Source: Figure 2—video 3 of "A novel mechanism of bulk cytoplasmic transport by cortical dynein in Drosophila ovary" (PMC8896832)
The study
The authors examine how the motor dynein contributes to the supply of material from nurse cells to the growing oocyte, their interconnected sister cell, through cytoplasmic bridges called ring canals. They image microtubules and cargoes in live egg chambers dissected into oil.

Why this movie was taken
It is one of several using different labels to look at microtubules in live egg chambers; no knockdown is mentioned. Ectopically expressed GFP-Patronin, a microtubule minus-end binding protein, labels microtubules (grey/white); LifeAct-TagRFP (actin) labels the ring canal (magenta). Spinning disk confocal. The file has text cards, a whole egg chamber view (scale bar 50 µm) and zoomed ring canal views (scale bar 10 µm); their exact order is not stated. A clock in seconds is printed, reading 510 sec in the last zoomed frame; the frame interval and egg chamber stage are not given for this movie.

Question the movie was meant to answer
How do Patronin-labelled microtubules behave over time in the nurse cells and at the nurse cell-oocyte ring canal?

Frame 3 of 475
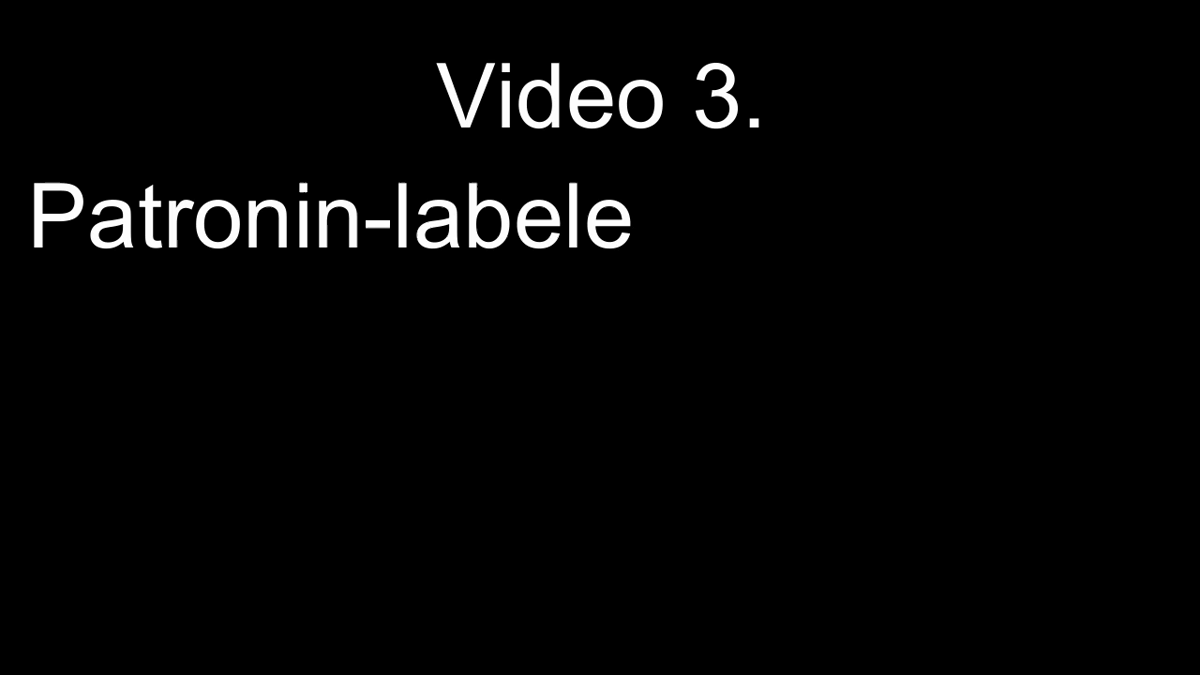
A Drosophila egg chamber is a germline cyst of sixteen sister cells, fifteen nurse cells and one oocyte, wrapped in somatic follicle cells. Incomplete divisions leave the germ cells joined by ring canals, bridges lined with actin, which LifeAct-TagRFP marks here. From other work, the polyploid nurse cells make mRNA, protein and organelles and pass them through these canals to the largely transcriptionally quiet oocyte. Dynein walks toward microtubule minus ends, so it can haul cargo along tracks running through a canal; when anchored to the cortex, it can instead slide the microtubules themselves.

Patronin, the fly CAMSAP, binds and protects minus ends. Ectopic GFP-Patronin decorates microtubules here, so the label should show whether filaments stay put, bend, glide within nurse cells or pass through the canal to the oocyte. Movement of whole, persistent filaments would suggest transport, probably by motors or carried in cytoplasmic flow, whereas lengthening or shortening at one end would suggest polymer turnover. With no knockdown mentioned, this movie can describe the motion but cannot by itself assign it to dynein.

No cells are visible yet: the frame holds only a partly typed title naming Patronin, so the state of the microtubules and canal is still unknown.

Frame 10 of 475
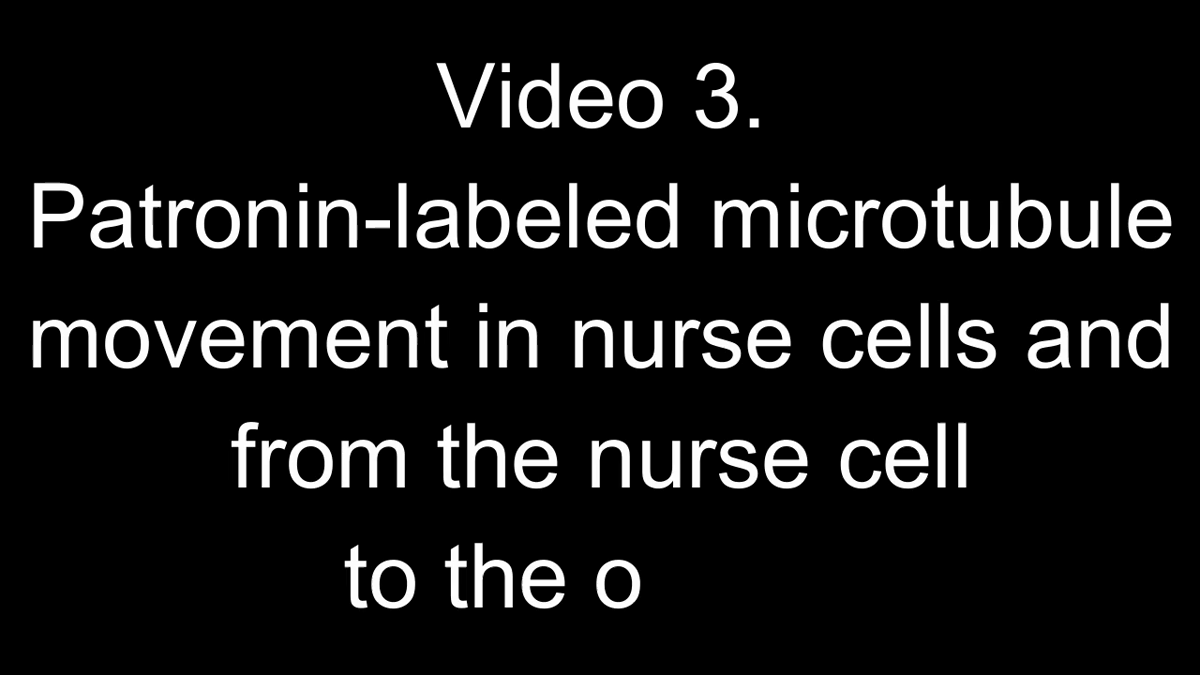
The egg chamber has still not come into view, so nothing yet shows how its microtubules behave. The title card now makes the authors' claim explicit: Patronin-labelled microtubules move within nurse cells and from the nurse cell toward what is presumably the oocyte, the last word being cut off at "o".

That claim holds two separate tests. Motion inside a nurse cell would show that filaments are not fixed in place, but it need not have a direction. Passage through the ring canal would be directional, and it would mean that the nurse cell exports the tracks themselves along with any cargo. To support it, a labelled filament should keep its shape while it crosses the LifeAct-marked canal. Patronin signal merely building up on the oocyte side would be weaker evidence, since free GFP-Patronin could diffuse through or bind filaments already there.

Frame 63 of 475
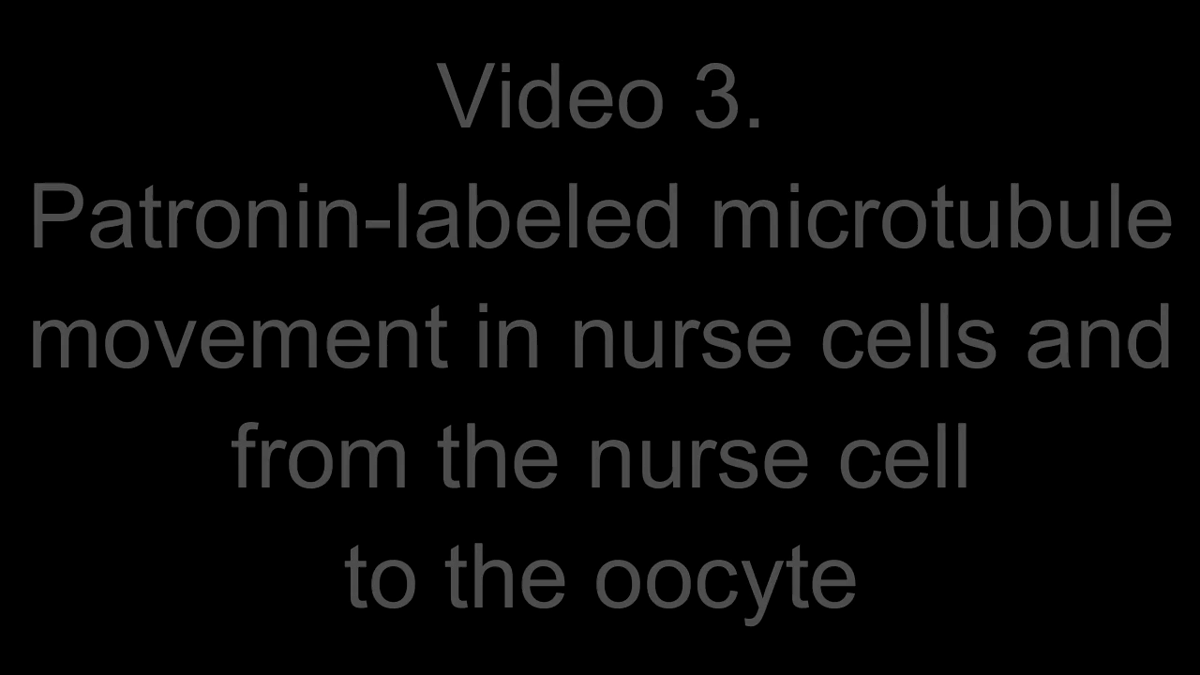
The egg chamber is still out of view, so this interval says nothing about how its microtubules behave. The completed title, now fading, confirms that the oocyte is the destination the authors claim, as the earlier note presumed.

Naming the oocyte matters because nurse cells are also joined to one another by ring canals, and only some of them connect directly to the oocyte. A filament crossing between two nurse cells would show that microtubules can pass through a canal, but not that they reach the oocyte. The views to come therefore need to show which cell lies on each side of the LifeAct-marked canal. They should also show whether filaments travel mostly one way, since movement in both directions would look more like mixing between sister cells than net supply to the oocyte.

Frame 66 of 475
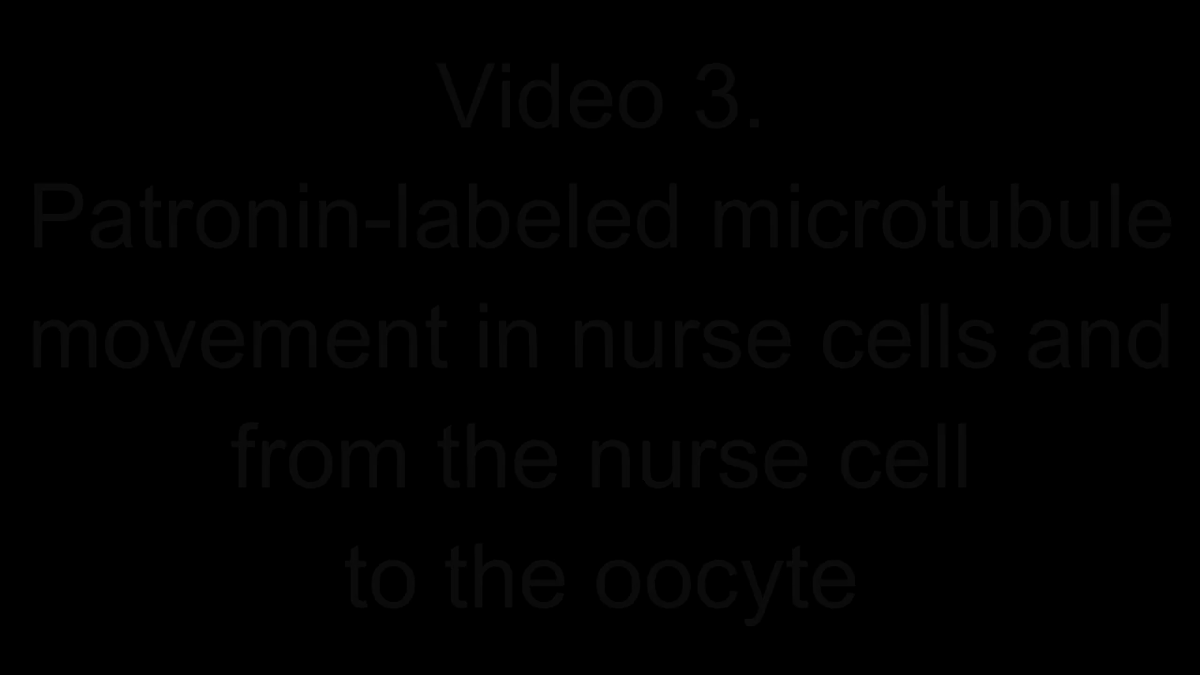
The egg chamber still has not appeared, so its nurse cells, oocyte and microtubules have shown nothing over this interval. Only the title has faded almost to black, and that fading says nothing about Patronin or actin signal. Both parts of the authors' claim, movement within nurse cells and passage to the oocyte, remain untested.

Once the tissue appears, the actin-rich ring canal can serve as an internal landmark. It is anchored in the membranes between two germ cells, so if the whole egg chamber drifts or is squeezed by its follicle cell sheath, the canal should shift along with the cells. Microtubules that change position relative to the canal would therefore be moving through the cytoplasm, whether driven by motors or carried by flow.

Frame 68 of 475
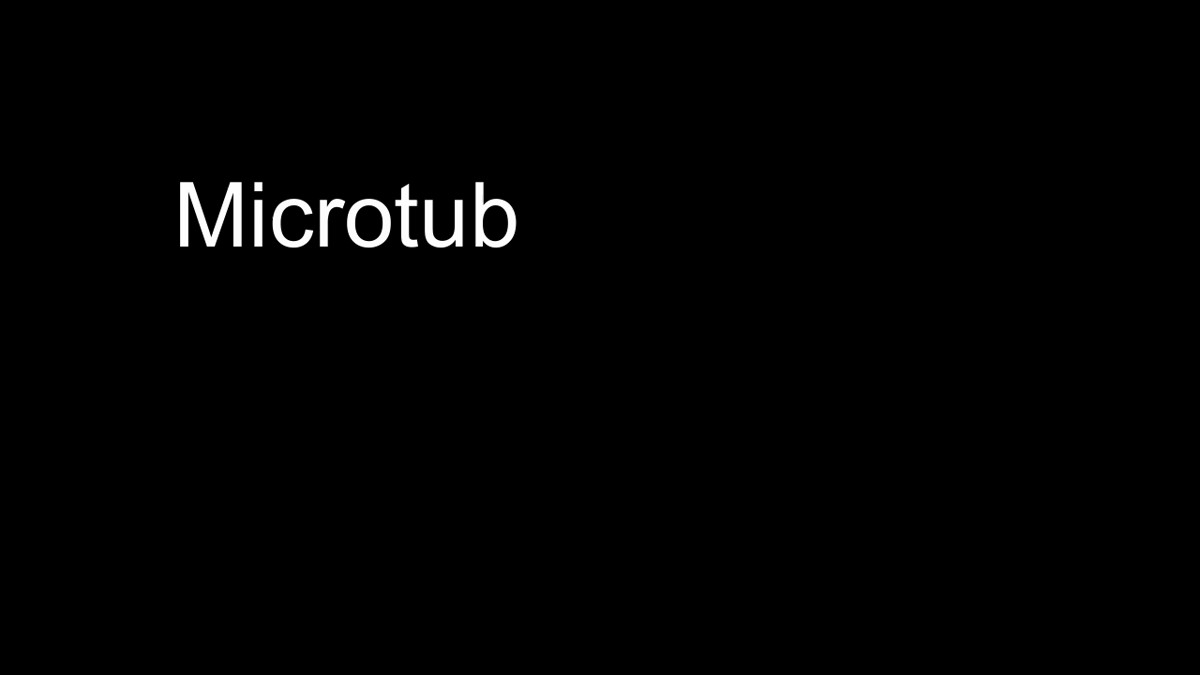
The egg chamber is still not on screen, so its microtubules have shown no behaviour over this interval. A second card has begun typing and so far reads only "Microtub", presumably the start of "Microtubule" and a label for the next sequence.

One point will matter when the filaments appear. In many cells, CAMSAP proteins such as Patronin bind at or near minus ends, and Patronin-coated stretches tend to be stable. If the ectopic GFP-Patronin here coats only part of each filament, a moving labelled segment would report the position of that stretch, while the rest of the polymer, including a growing plus end, could go unseen. Because a stable coated stretch should neither grow nor shrink quickly, its displacement at constant length would argue for movement of the filament itself rather than turnover, though the label alone would not show what drives it.

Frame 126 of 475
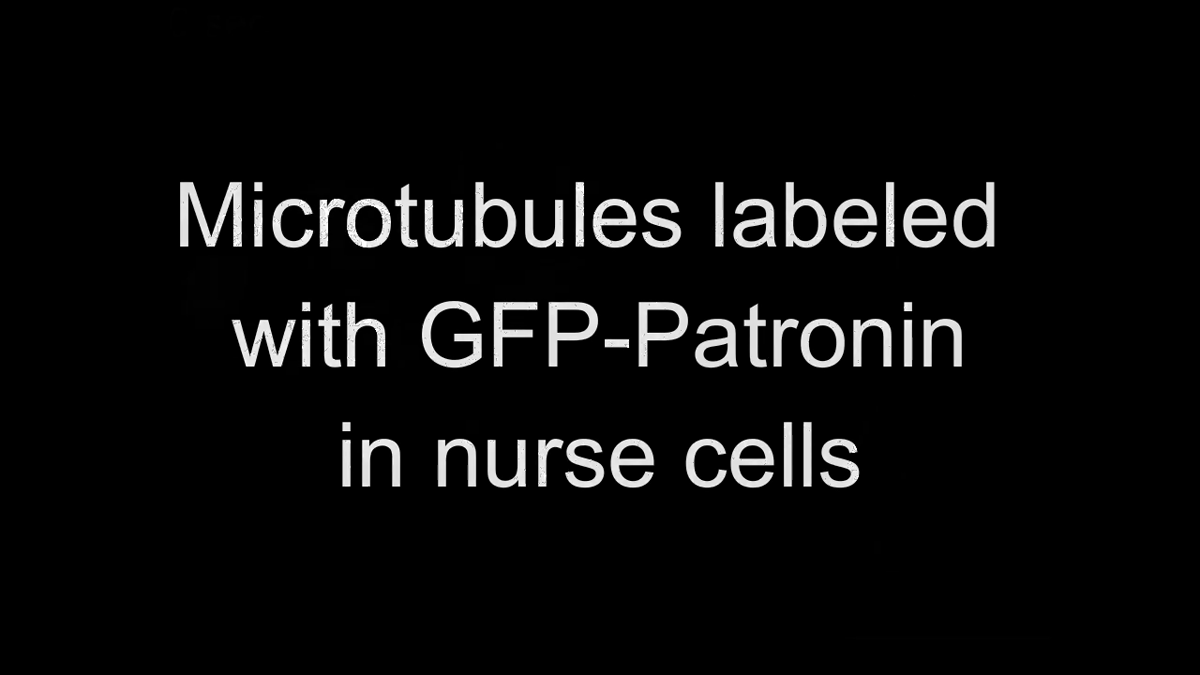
The nurse cells' microtubules have still shown no behaviour, because the completed card only says that the coming sequence shows GFP-Patronin-labelled microtubules in nurse cells. It is starting to dissolve into an image too faint to interpret. The first test is therefore probably movement within nurse cells, with the crossing into the oocyte left for later views.

Inside a nurse cell, the pattern of movement can help separate the possible causes. Cytoplasmic flow should carry neighbouring filaments together, often sideways, at similar speed. Motors sliding microtubules would more likely drive single filaments along their own length, sometimes in opposite directions or past stationary neighbours, and could make them buckle where they meet resistance. Mixed motion would be harder to assign, since sliding filaments can drag cytoplasm with them. Even clear sliding would not tell dynein from kinesin-1, which slides microtubules in other fly cells.

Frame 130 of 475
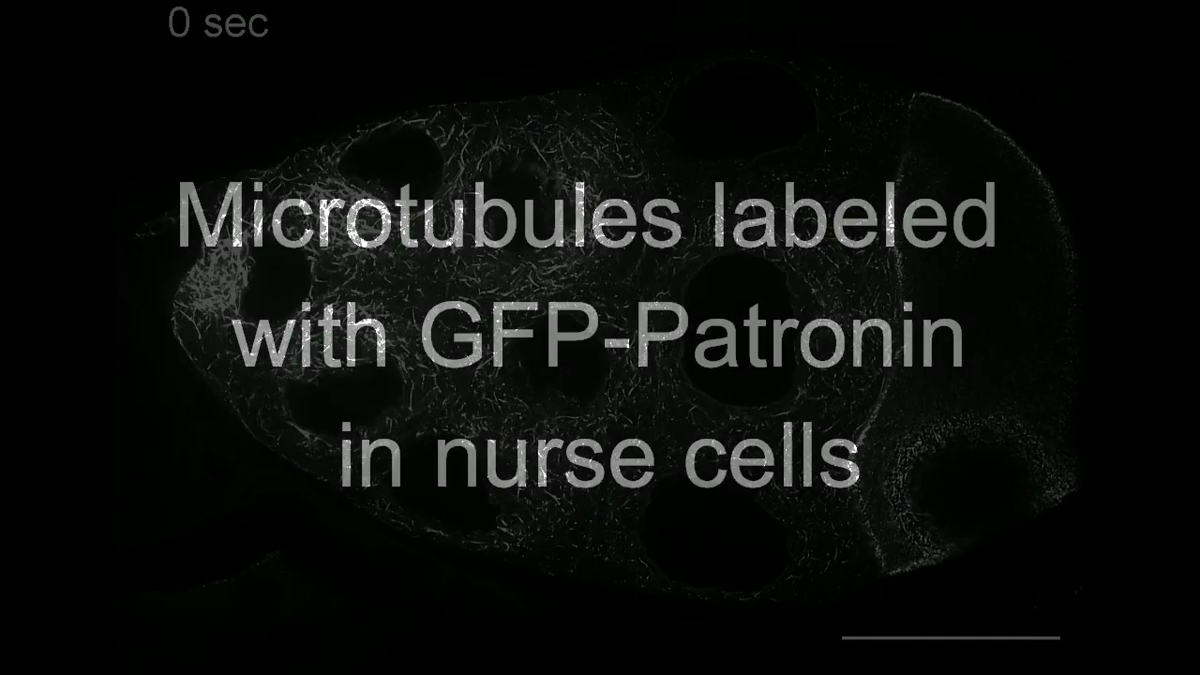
The nurse cells fill their cytoplasm with many short, often curved Patronin-labelled filaments, now seen as the egg chamber fades in at 0 sec. Many can be told apart rather than merging into long bundles, so the motion of individual filaments may be followed. They run in mixed directions around the large nuclei, which exclude the label, with no obvious common track toward the oocyte. The anterior nurse cells look denser in filaments, perhaps because of focal depth or expression level.

The oocyte, at the posterior, differs: its interior is nearly free of resolvable filaments, while Patronin outlines its cortex and surrounds a dark area at its anterior corner, probably its nucleus. In other work, Patronin helps anchor non-centrosomal microtubules at the oocyte cortex, which fits. The oocyte's modest size suggests about stage 9.

The clock stays at 0 sec, so the brightening is only the dissolve and no microtubule movement has been shown.

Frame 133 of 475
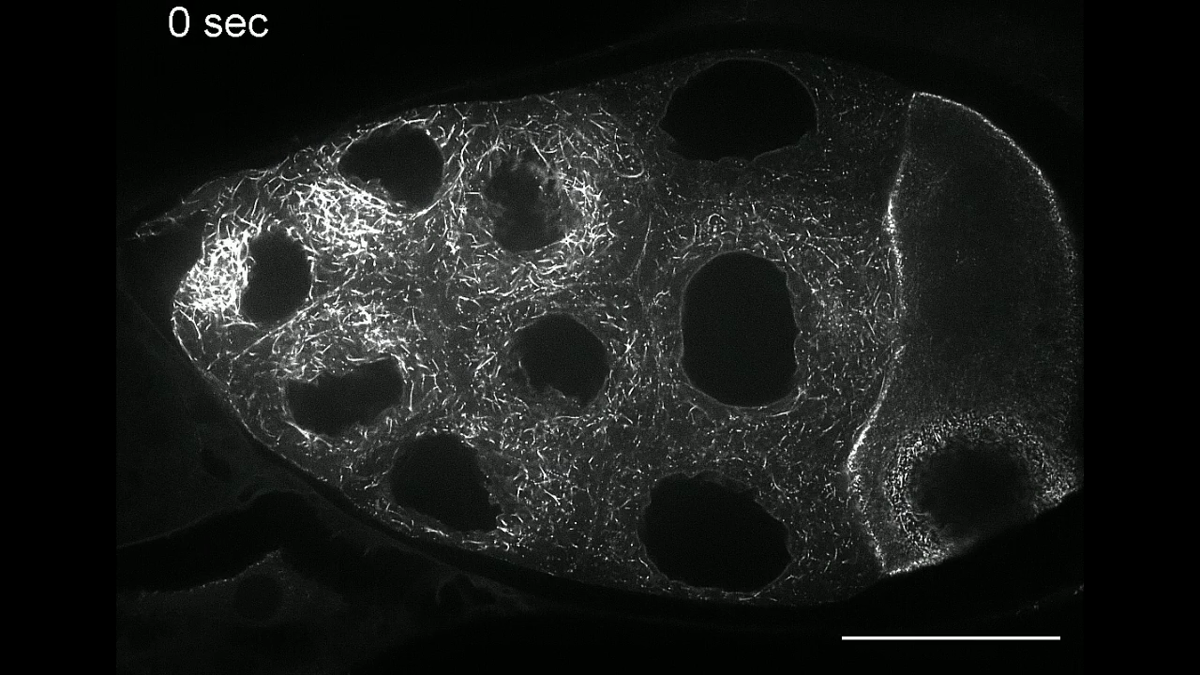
No microtubule movement has been shown yet: the clock still reads 0 sec, and the filaments keep their places while the card clears. The full-strength view does sharpen the starting state.

Most nurse cell filaments lie separately in the cytoplasm, but the earlier note needs a limit: in the anterior nurse cells some pile into dense mats against one side of a nucleus, where individual filaments would be hard to follow. Nurse cells bordering the oocyte hold shorter, sparser filaments and dots, some perhaps filaments seen end-on. They should be the easier cells in which to track motion.

The oocyte keeps its Patronin mainly at the cortex, especially along the nurse cell border, and in a dense granular halo around its probable nucleus. The surrounding follicle cells are almost unlabelled, so expression is probably germline-restricted and these filaments belong to the nurse cells and oocyte. No ring canal can be identified here, so export cannot yet be judged.

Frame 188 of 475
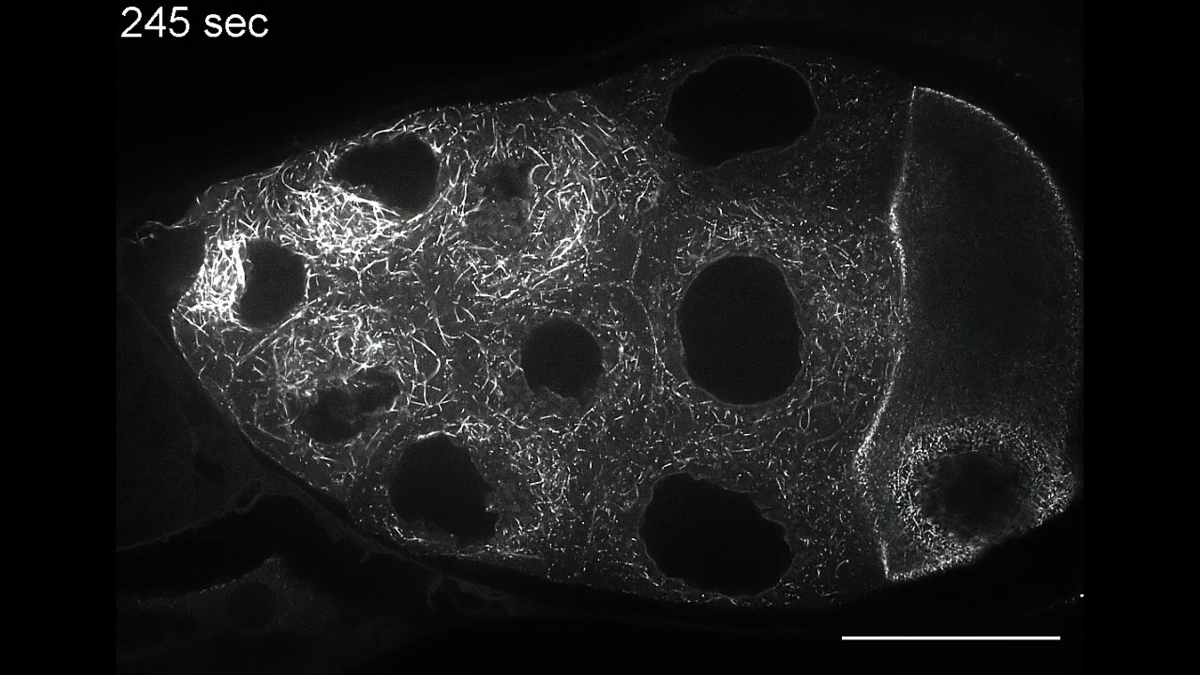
The nurse cells move their microtubules continuously while keeping the overall layout. Steps of 5 sec let some Patronin-labelled filaments be followed: most of the pattern persists from one step to the next, resemblance to the starting pattern fades over about a minute, and by 245 sec almost none remains, although the cells and their borders barely shift. Some curved filaments in the anterior cytoplasm stay recognisable for a minute or more, and a few dots or short filaments travel, one covering about 3 µm in 50 sec while nearby structures stay put. Displacement of persistent pieces points to transport, by motors or local flow, as well as any turnover. The paths share no direction toward the oocyte. The anterior mats hold their place as their filaments rearrange, though the most anterior one narrows.

Two anterior nurse cell nuclei show progressively smaller sections as labelled cytoplasm replaces them, while the larger posterior nuclei hardly change. These nuclei are probably moving or being cut nearer their caps by slight focal drift. In the oocyte, cortical Patronin and the perinuclear halo stay put, and the interior gains no obvious filaments, so export remains unshown.

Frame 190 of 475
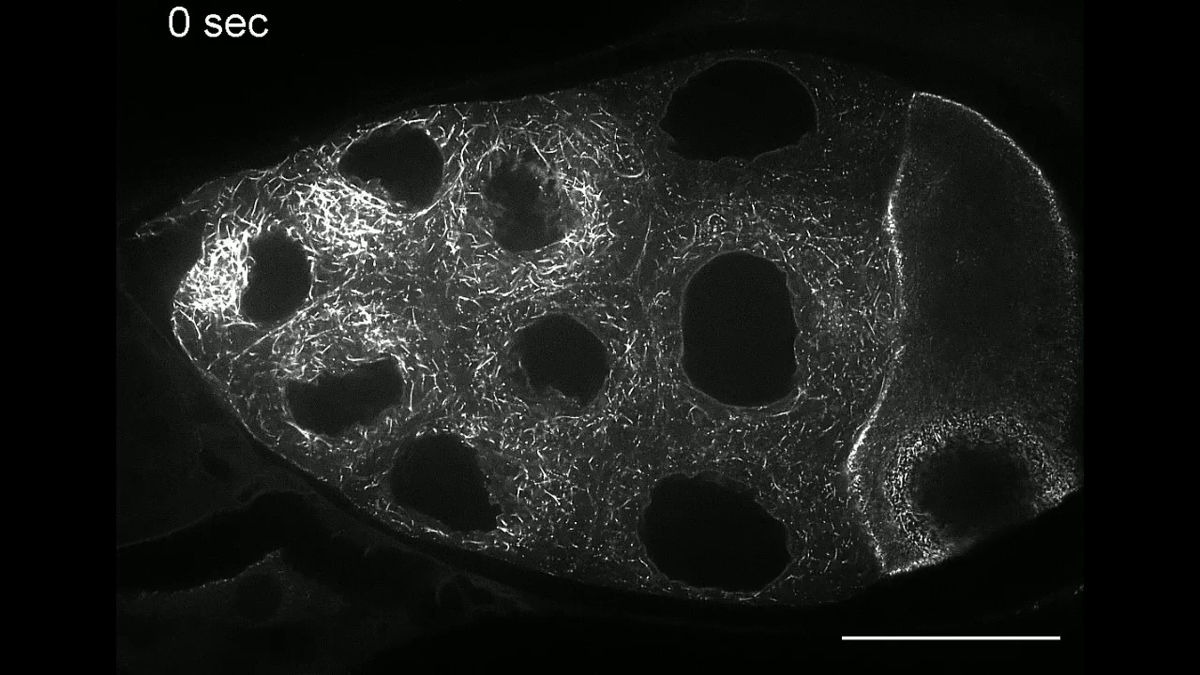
The egg chamber has not reversed its changes: the clock drops from 245 sec back to 0 sec, so the same sequence is replaying. The re-enlarged anterior nuclei and restored filament positions are the starting state, not recovery.

The restart does put end and start side by side. The Patronin-marked boundary between two anterior nurse cells lies in nearly the same place at both times, yet most of the short filaments beside it cannot be matched one to one. This supports rearrangement within the cytoplasm rather than movement of the cells, though two views 245 sec apart cannot by themselves separate sliding from turnover.

One of the two shrinking nuclei already has a hazy, ragged edge at 0 sec, which fits a section grazing its cap and favours nuclear movement or focal drift over true shrinkage. The oocyte interior lacks obvious filaments at both times.

